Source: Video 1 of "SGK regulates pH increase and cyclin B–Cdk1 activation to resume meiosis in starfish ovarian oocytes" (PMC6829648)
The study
Fully grown oocytes of the starfish Asterina pectinifera, arrested in prophase of meiosis I, are isolated from the ovary and given the maturation-inducing hormone 1-methyladenine (1-MA). The authors study the kinase SGK, intracellular pH and the cell cycle machinery during the response. In some experiments they hold intracellular pH at chosen values with modified, sodium-free seawater.

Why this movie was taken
It is the control for three companion movies with clamped intracellular pH (about 6.7, 7.0 and 7.2). One oocyte in ordinary artificial seawater (label "ASW"), pH not clamped, is filmed before and after 1-MA. Single panel, transmitted-light DIC, greyscale, no fluorescent marker. Focus is on the equatorial plane of the germinal vesicle (GV), the oocyte's large nucleus, and was not changed during filming. One image every 10 s at 23°C. The printed clock counts from 1-MA treatment, from -3 min to 45 min. Scale bar 25 µm.

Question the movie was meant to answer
Under control conditions, what changes, if any, are seen in the GV region and the surrounding granular cytoplasm after 1-MA, and when?

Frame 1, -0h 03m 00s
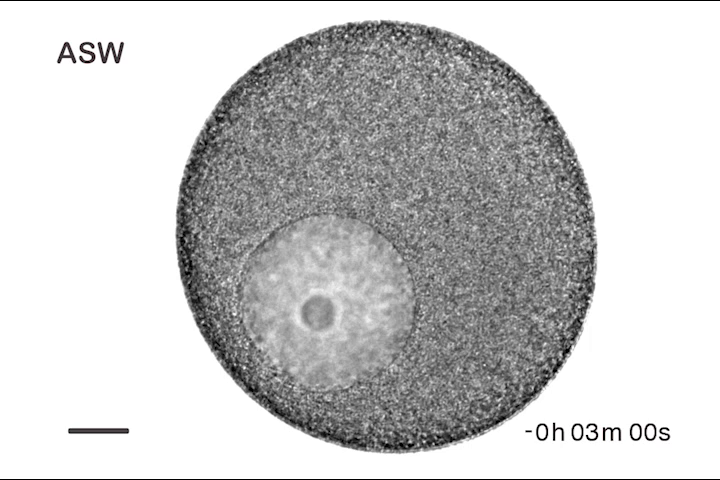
This is a fully grown starfish oocyte held in prophase of meiosis I, with cyclin B-Cdk1 kept inactive by inhibitory phosphorylation. Its arrest shows in the intact germinal vesicle (GV), a nucleus about 70 µm across in a cell of about 175 µm. A continuous, smooth envelope keeps yolk granules and other organelles out, so the nucleoplasm looks clear against the densely granular cytoplasm. Inside sits one compact nucleolus, roughly 14 µm wide; the chromosomes cannot be identified. The GV lies off-centre near the cortex, which in starfish oocytes marks the animal pole, where polar bodies later form.

From other work, 1-MA acts at the oocyte surface, releasing Gβγ from a G protein and activating PI3K. Downstream kinases, including SGK, shift the balance between Cdc25 and Myt1 so that Cdk1 switches on and the GV breaks down, typically within about half an hour. SGK is also linked to a rise in intracellular pH through Na⁺/H⁺ exchange, which is why sodium-free seawater lets the authors clamp pH. Here the oocyte is free to set its own pH, giving the normal timetable for the nuclear boundary, nucleolus and granule movements. Three minutes before hormone, nothing in the frame suggests that meiosis has resumed.

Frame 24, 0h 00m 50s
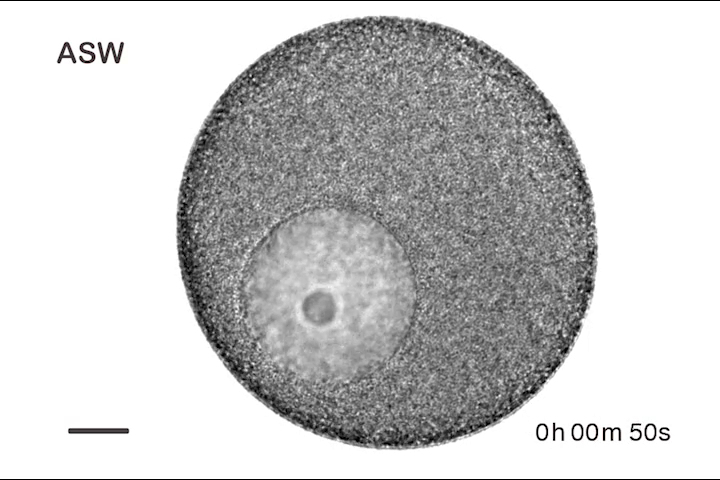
The oocyte has been in 1-MA for 50 seconds and still has the structure of prophase arrest: the GV envelope is continuous and smooth, granules stay excluded, and the nucleolus remains compact and the same size. The faint mottling of the nucleoplasm shifts, but it did so before hormone as well, so it is not a response. Around the time of hormone addition the whole cell, GV and nucleolus moved together by about 2 µm, most likely because the medium was disturbed rather than because the nucleus migrated.

The three minutes before hormone serve as a baseline, showing that the GV is stable without the signal. The lack of change afterward does not mean that signalling is silent. From other work, Gβγ-PI3K signalling starts within the first minutes, but DIC cannot show kinase activity or pH. Cyclin B-Cdk1 has probably not yet reached the level needed to dismantle the envelope.

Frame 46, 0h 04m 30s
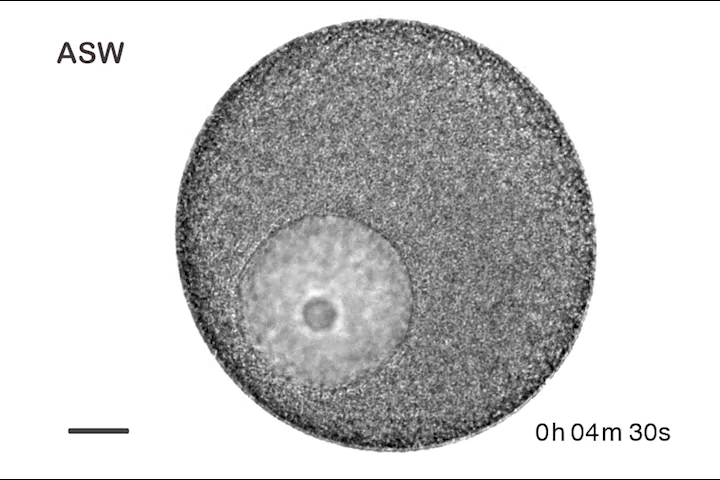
The oocyte remains in the pre-breakdown phase at 4.5 min in 1-MA. The GV envelope is still continuous, its size is steady, granules stay outside, and the nucleolus is compact. The envelope therefore still holds back granules, and Cdk1 activity is probably still below the level that dismantles the envelope and lamina. Earlier kinase steps and any pH rise may be under way, but DIC would not show them.

The one directional change is small: the GV creeps at most about 2 µm toward the nearest cortex relative to the cell outline, and its nucleolus by less than 1 µm. It moves gradually, and unlike the shift around hormone addition, the cell accounts for only part of it. This could be the GV settling closer to the presumed animal pole, perhaps through cytoskeletal tension or cytoplasmic flow. Slight rolling of the oocyte through the fixed focal plane could produce the same displacement, so I would not call it a hormone response yet.

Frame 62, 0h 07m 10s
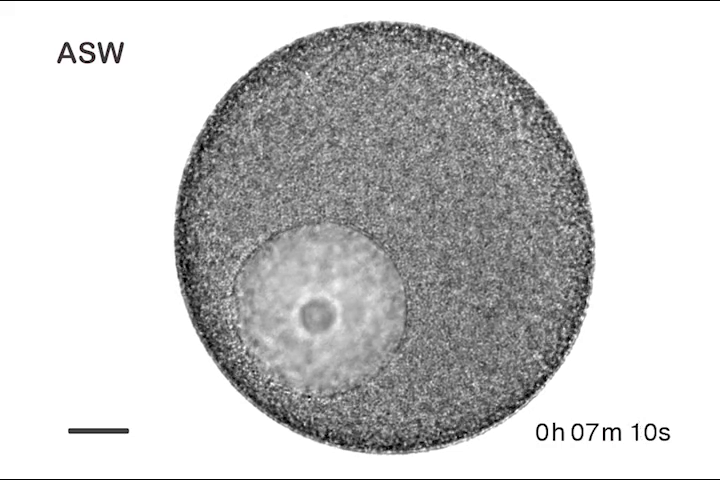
The oocyte still holds its prophase nuclear architecture at just over 7 min, but its granular cytoplasm has become more restless. Across the cytoplasm far from the GV, the granule pattern now changes faster: after a minute it keeps a correlation of only about 0.5 with itself, against about 0.8 before hormone. The hormone may be loosening the cytoplasm or increasing active stirring, although slow rolling of the cell could add to the change.

The GV also keeps drifting toward the presumed animal cortex. Its boundary moves about 2 µm or slightly more relative to the cell outline, slowly at first and then more noticeably over the last half-minute. The nucleolus stays almost in place, so it now sits closer to the middle of the GV. If the displacement is real, the nucleolus is probably not rigidly tied to the envelope and lags inside a soft nucleoplasm. Cytoskeletal forces or flow could drive this, but rolling could also shift a GV and nucleolus at different depths by different amounts.

The envelope remains continuous, GV size is steady, granules stay out and the nucleolus is undiminished. Cdk1 probably remains below the level that dismantles the envelope.

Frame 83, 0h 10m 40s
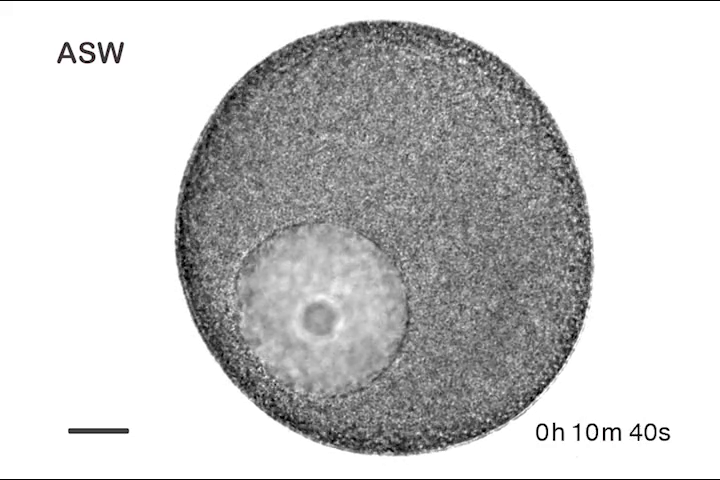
The oocyte begins to change shape while its nuclear envelope remains intact. From about 9 min the flank nearly opposite the GV draws in by about 1 µm and flattens, its radius of curvature rising from about 90 to nearly 100 µm by 10 min 40 s, while a neighbouring shoulder becomes more sharply curved. The once nearly round cell now looks slightly angular. The cortex nearest the GV changes much less. The GV and nucleolus creep about 1 µm further toward their nearest cortex until about 8.5-9 min, then turn back by about 1 µm as the outline changes, which weakens the idea of steady migration toward the presumed animal pole.

In other starfish oocytes, 1-MA lowers the stiffness of the cortex around GV breakdown in a way that depends on actin (PMC7158055). A softer or unevenly tense cortex could probably flatten this flank, though contact with the chamber or slight rolling could also alter the outline in one focal plane. Granules still rearrange faster than before hormone.

The GV envelope still excludes granules, and the nucleolus remains compact and undiminished. If the shape change is a hormone response, it precedes visible nuclear disassembly.

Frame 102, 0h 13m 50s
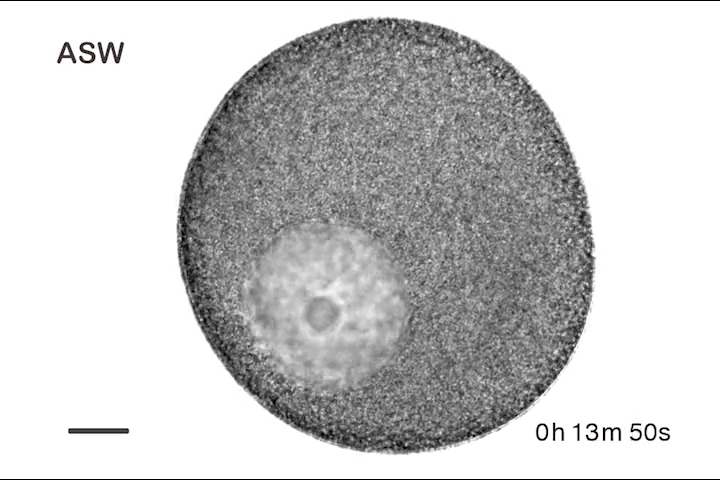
The oocyte has begun germinal vesicle breakdown (GVBD), the first unmistakable sign of meiotic resumption. The GV envelope stays traceable as a thin, sharp line through 13 min 20 s, then loses that line around most of its circumference within the next 30 s. The clear nucleoplasm now meets the granular cytoplasm at a ragged edge, which still lies within about 1 µm of where the envelope was. Granules' bulk remains outside, and the nucleolus keeps its outline, so the envelope fails before the nuclear contents disperse. The lead-up was active: granules rearranged fastest at about 12 min, and the flattening of the flank opposite the GV was complete by about 12.5 min.

Cyclin B-Cdk1 has probably now passed the level needed for breakdown. In other starfish oocytes, nuclear pores disassemble first, letting smaller molecules leak, and an Arp2/3-dependent actin shell then ruptures the envelope within about 90 s (PMC7028370). The abrupt loss fits that second step, but DIC shows neither pores nor actin, and molecular leakage could have begun unseen before the line was lost.

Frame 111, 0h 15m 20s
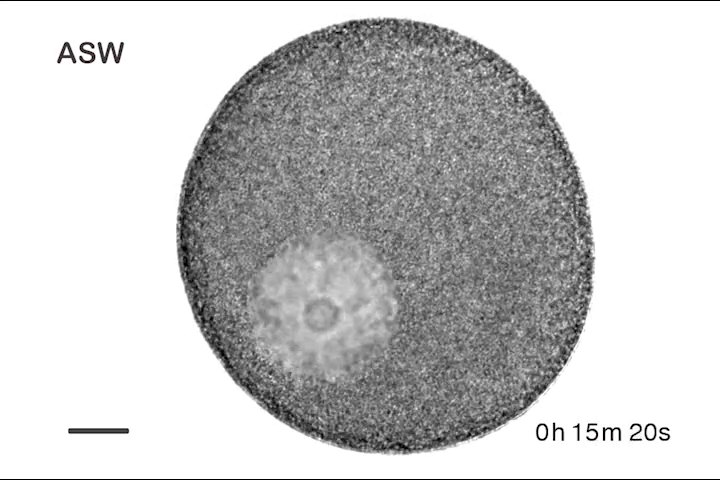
The GV remnant is now being invaded from its edges, as breakdown passes from envelope rupture to mixing of nucleoplasm and cytoplasm. The clear region shrinks from about 70 to 62 µm across in 90 s, gradually rather than in a second abrupt step. Its edge starts to recede from about 14 min, most on the flanks facing the cell interior and the bottom of the GV and least toward the nearest cortex.

Granules probably advance into the space the envelope had protected, while nucleoplasm seeps outward. The nucleoplasm also turns greyer and closer to cytoplasm in contrast. Yet the remnant stays coherent and rounded, suggesting a gel-like content that mixes slowly. In other starfish work, an actin network forms in the nuclear region and contracts (PMC5788506), which could also pull the region inward; DIC cannot separate these.

The nucleolus holds its place and size, but its interior has lost more than half of its contrast since the envelope line disappeared, leaving a darker rim. Its disassembly thus begins within about half a minute of rupture, probably as Cdk1 or cytoplasmic factors reach it.

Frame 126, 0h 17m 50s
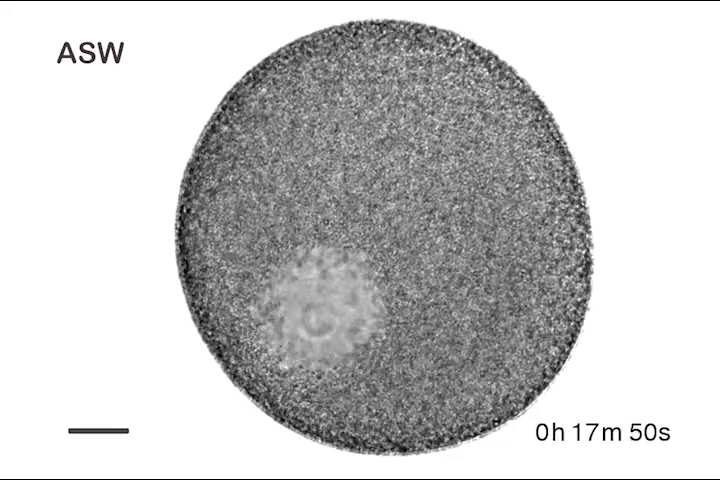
The oocyte is now dismantling its nucleolus while cytoplasm continues to close in on the GV remnant. The nucleolus continues the fading that began with envelope loss: its paled interior becomes indistinguishable from the nucleoplasm by about 17 min, and its rim is now a faint, incomplete ring. In other cells, Cdk1 phosphorylation stops rRNA transcription and disperses nucleolar proteins; here the loss of optical contrast probably means its dense material is dissolving into the nucleoplasm. The ring moves by only about 1 µm within the cell, so nothing points to sideways displacement, though a slow drift in depth cannot be excluded.

The remnant shrinks from about 62 to 53 µm across, somewhat more slowly than in the preceding interval. Granules just outside it on the interior side advance by only 1-1.5 µm while the edge there recedes several micrometres. Most of the shrinkage is therefore probably granules and nucleoplasm interpenetrating at the edge, with bulk inward flow a smaller part. The remnant remains rounded, so its contents still resist free dispersal, perhaps through a residual gel or actin meshwork. Chromosomes and spindle remain invisible.

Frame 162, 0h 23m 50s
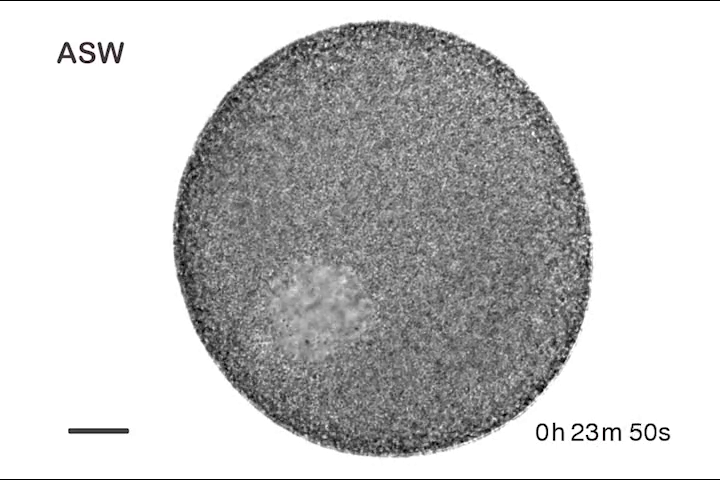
The oocyte has finished dismantling its visible nucleolus, and cytoplasm is now mixing slowly into what remains of the GV. The nucleolar ring is reduced to a trace by 18 min 50 s, is lost by 19 min 50 s, and does not return. Dissolution is therefore more likely than a drift out of focus, though a single plane cannot fully exclude the latter.

The remnant shrinks from about 53 to 44 µm across in 6 min, less than half the previous rate, and recedes mostly from the cell interior, where nearby granules move 2-3 µm toward it. It also becomes coarsely mottled, and from about 21 min small dark specks lie inside it, probably granules penetrating the former nucleoplasm rather than chromosomes. Elsewhere in the cytoplasm, granule rearrangement calms from about 19 min, though not quite to its level before hormone. The restlessness thus brackets envelope failure and eases as this interval begins.

The slower shrinkage could mean that early, perhaps actin-assisted invasion is giving way to diffusion and gentle flow through a residual gel. In other starfish oocytes, an actin network carries the chromosomes to the assembling spindle at this stage (PMC5788506); neither is visible here.

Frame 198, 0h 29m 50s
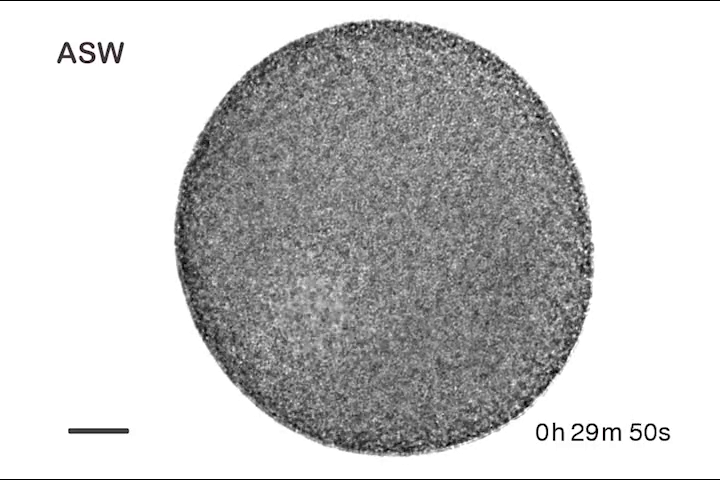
The oocyte has almost completed mixing its former nucleoplasm with the cytoplasm, about 16 min after the envelope failed. The remnant first keeps receding at its edges, from about 44 to 34 µm across by 27 min 50 s. Its interior then breaks into small clear pockets between granular lanes, and by 29 min 50 s only a faint patch of about 30 µm remains, with texture close to that of the surrounding cytoplasm.

This late loss of contrast throughout the patch suggests granules have penetrated it rather than merely closing around it, probably as residual gel or actin meshwork loosens. The patch fades roughly in place, without visible transport toward the cortex, so drift out of focus is a less likely explanation, though not excluded.

Shrinkage is faster than in the preceding 6 min, perhaps because a smaller remnant mixes more readily. Chromosomes and spindle remain invisible, so meiotic progress beyond GVBD cannot be judged.

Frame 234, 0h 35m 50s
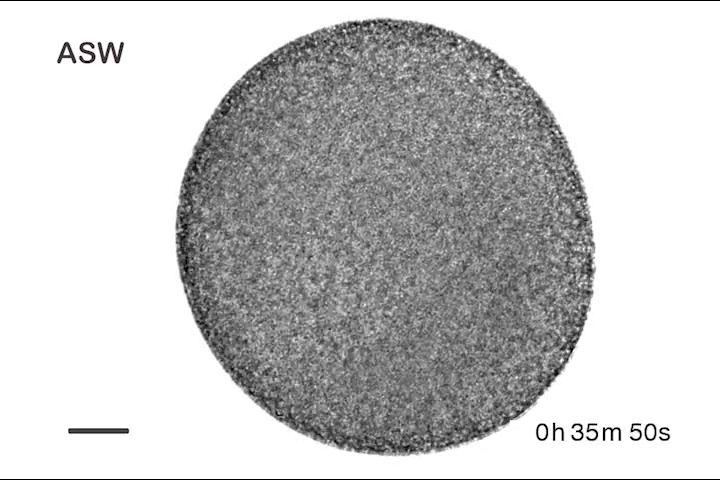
The oocyte has now completed most of the visible part of GVBD, blending the last of its nucleoplasm into the granular cytoplasm. The faint patch left at 29 min 50 s breaks up further over the next two minutes as granules fill its clear pockets. From about 32 min 50 s it has no boundary I can trace. A slightly paler area lingers there, no stronger than the variation elsewhere in the cell, and it keeps fading through 35 min 50 s, so fine mixing probably continues. Loss of the boundary therefore took roughly 19 min from loss of the envelope line, with rupture taking under a minute and mixing most of the rest.

The end of a distinct remnant fits a residual gel or actin meshwork that has loosened enough for granules to pass, though DIC cannot show that directly. Cell size is steady, the flank opposite the former GV stays flattened, and no polar body appears. In other starfish oocytes, the meiosis I spindle assembles near the animal cortex around this stage and the first polar body comes later, so its absence does not suggest a block.

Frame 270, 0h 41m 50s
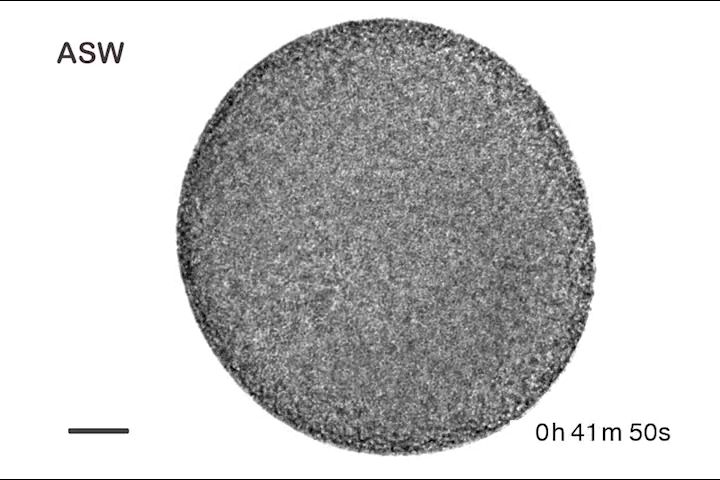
The oocyte stays in its post-breakdown state, with former nucleoplasm and cytoplasm forming one granular compartment. Over these 6 min no boundary or nucleolus reappears. The last trace of paleness at the former GV site evens out by about 39 min, and otherwise the granule texture changes only by the fine shuffling seen throughout the cell. The cell keeps its size and the flattened flank opposite the former GV, with no sign of a polar body in this plane.

The lasting absence of a nucleus fits sustained cyclin B-Cdk1 activity, which in other oocytes keeps the envelope disassembled as the meiosis I spindle forms, but DIC shows neither kinase nor spindle. Failure to re-form would not by itself prove high Cdk1, because starfish oocytes normally pass from meiosis I to II without rebuilding a nucleus. In this species, unfertilized oocytes form the first polar body 65-75 min after 1-MA (PMC7158055), so the quiet cortex is expected. For the pH-clamped oocytes, the useful control times are therefore envelope-line loss by 13 min 50 s, nucleolar loss by about 19 min 50 s, and loss of the remnant's boundary near 33 min.

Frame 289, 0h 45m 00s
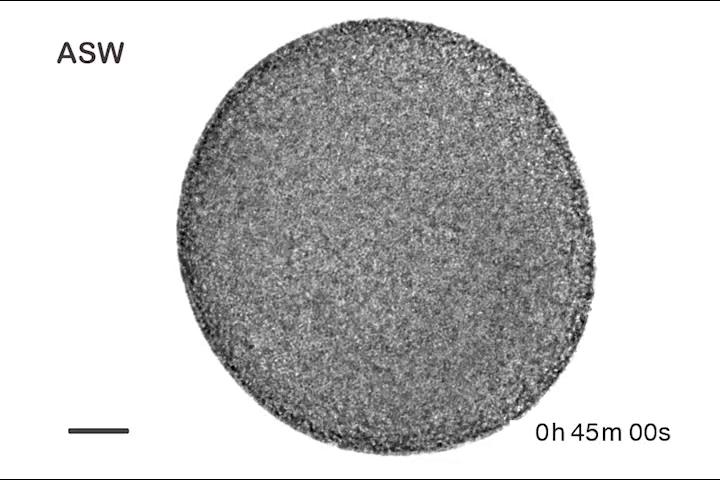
The oocyte ends the recording still in its post-breakdown state, with no visible change over the last three minutes. Granules keep shuffling finely throughout the cytoplasm, and no nucleus, nucleolus or clear pocket returns. The cell outline stays steady, including the flattened flank opposite the former GV, and no polar body appears in this plane. No boundary has been traceable for about 12 min, and the former GV site has matched its surroundings for about 6 min, so the mixing is lasting.

The oocyte is probably building or holding its meiosis I spindle near the animal cortex, but granules would hide it in DIC, and filming stops well before the first polar body is normally expected. The movie therefore shows that with pH left free, this oocyte completes GVBD, with abrupt envelope failure followed by slow mixing. It does not show what pH contributed: pH was not measured here, and one cell gives no spread in timing, so that rests on comparison with the clamped oocytes.

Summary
A starfish oocyte waits in prophase I with Cdk1 held inactive and its chromosomes in a large GV. From other work, 1-MA signals through Gβγ, PI3K and downstream kinases, including SGK, to activate cyclin B-Cdk1, which dismantles the nucleus; the movie shows only the structural outcome. For over 13 min after hormone, the GV (about 70 µm) keeps granules out and its nucleolus stays compact. Meanwhile the GV shifts by a few micrometres, granules rearrange faster throughout the cytoplasm (clear by 7 min, fastest near 12 min, calmer by 19 min), and the flank nearly opposite the GV flattens from about 9 min. Between 13 min 20 s and 13 min 50 s the envelope line disappears around most of the GV. Cytoplasm then closes in: the clear remnant is about 62 µm across at 15 min 20 s, 44 µm at 23 min 50 s and a faint 30 µm patch at 29 min 50 s. The nucleolus begins to pale as the envelope line goes and is lost by 19 min 50 s. By about 33 min no boundary remains, the last paleness evens out by about 39 min, and the oocyte stays that way to 45 min, without a visible polar body.

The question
The movie clearly answers what happens structurally in this oocyte. With pH unclamped, the GV breaks down: its boundary is intact at 7 min 10 s, as before hormone, and fails by 13 min 50 s. By 15 min 20 s the remnant is ragged and smaller but still contains a paling nucleolus. The nucleolus is lost by 19 min 50 s, a faint mottled patch remains at 29 min 50 s, and granular cytoplasm occupies the site from about 33 min through 45 min. The surrounding cytoplasm first becomes restless, then advances inward and mixes. In the companion movies the envelope also fails, at about 12-13.5 min (pH 7.2), 14.5-16 min (pH 7.0) and 20.5-21 min (pH 6.7), but a pale patch is still visible at 80 min at pH 6.7 and 7.0, so mixing differs most. With one oocyte per condition there is no measure of variability, and DIC reveals neither pH, SGK and Cdk1 activity, nor spindle assembly.

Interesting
First, the nucleolus starts to pale within about half a minute of envelope-line loss, interior before rim, and takes 5-6 min to vanish. Rupture may admit Cdk1 or other cytoplasmic factors that dissolve it, or both may follow the same rise in Cdk1. The timing is fairly certain, the cause is not. Image a tagged nucleolar protein with a Cdk1 activity sensor, or add a Cdk1 inhibitor just after rupture.

Second, the unbounded remnant stays coherent for over 15 min, while nearby granules move inward far less than its edge recedes. Granules therefore probably penetrate a nucleoplasmic gel or actin meshwork that resists mixing. Slow mixing is certain; the mechanism is a guess. Label F-actin, inject inert dextrans of several sizes, and depolymerise actin after rupture.

Third, granules grow restless and the flank opposite the GV flattens in the minutes before envelope failure. The companion oocytes also change outline beforehand, on different flanks. In other work the cortex softens around GVBD (PMC7158055), so this may be a hormone response. Confidence is moderate to low, because rolling or chamber contact could mimic it and no untreated oocyte was filmed. Film untreated oocytes in three dimensions, and measure cortical stiffness and granule motion in several treated ones.

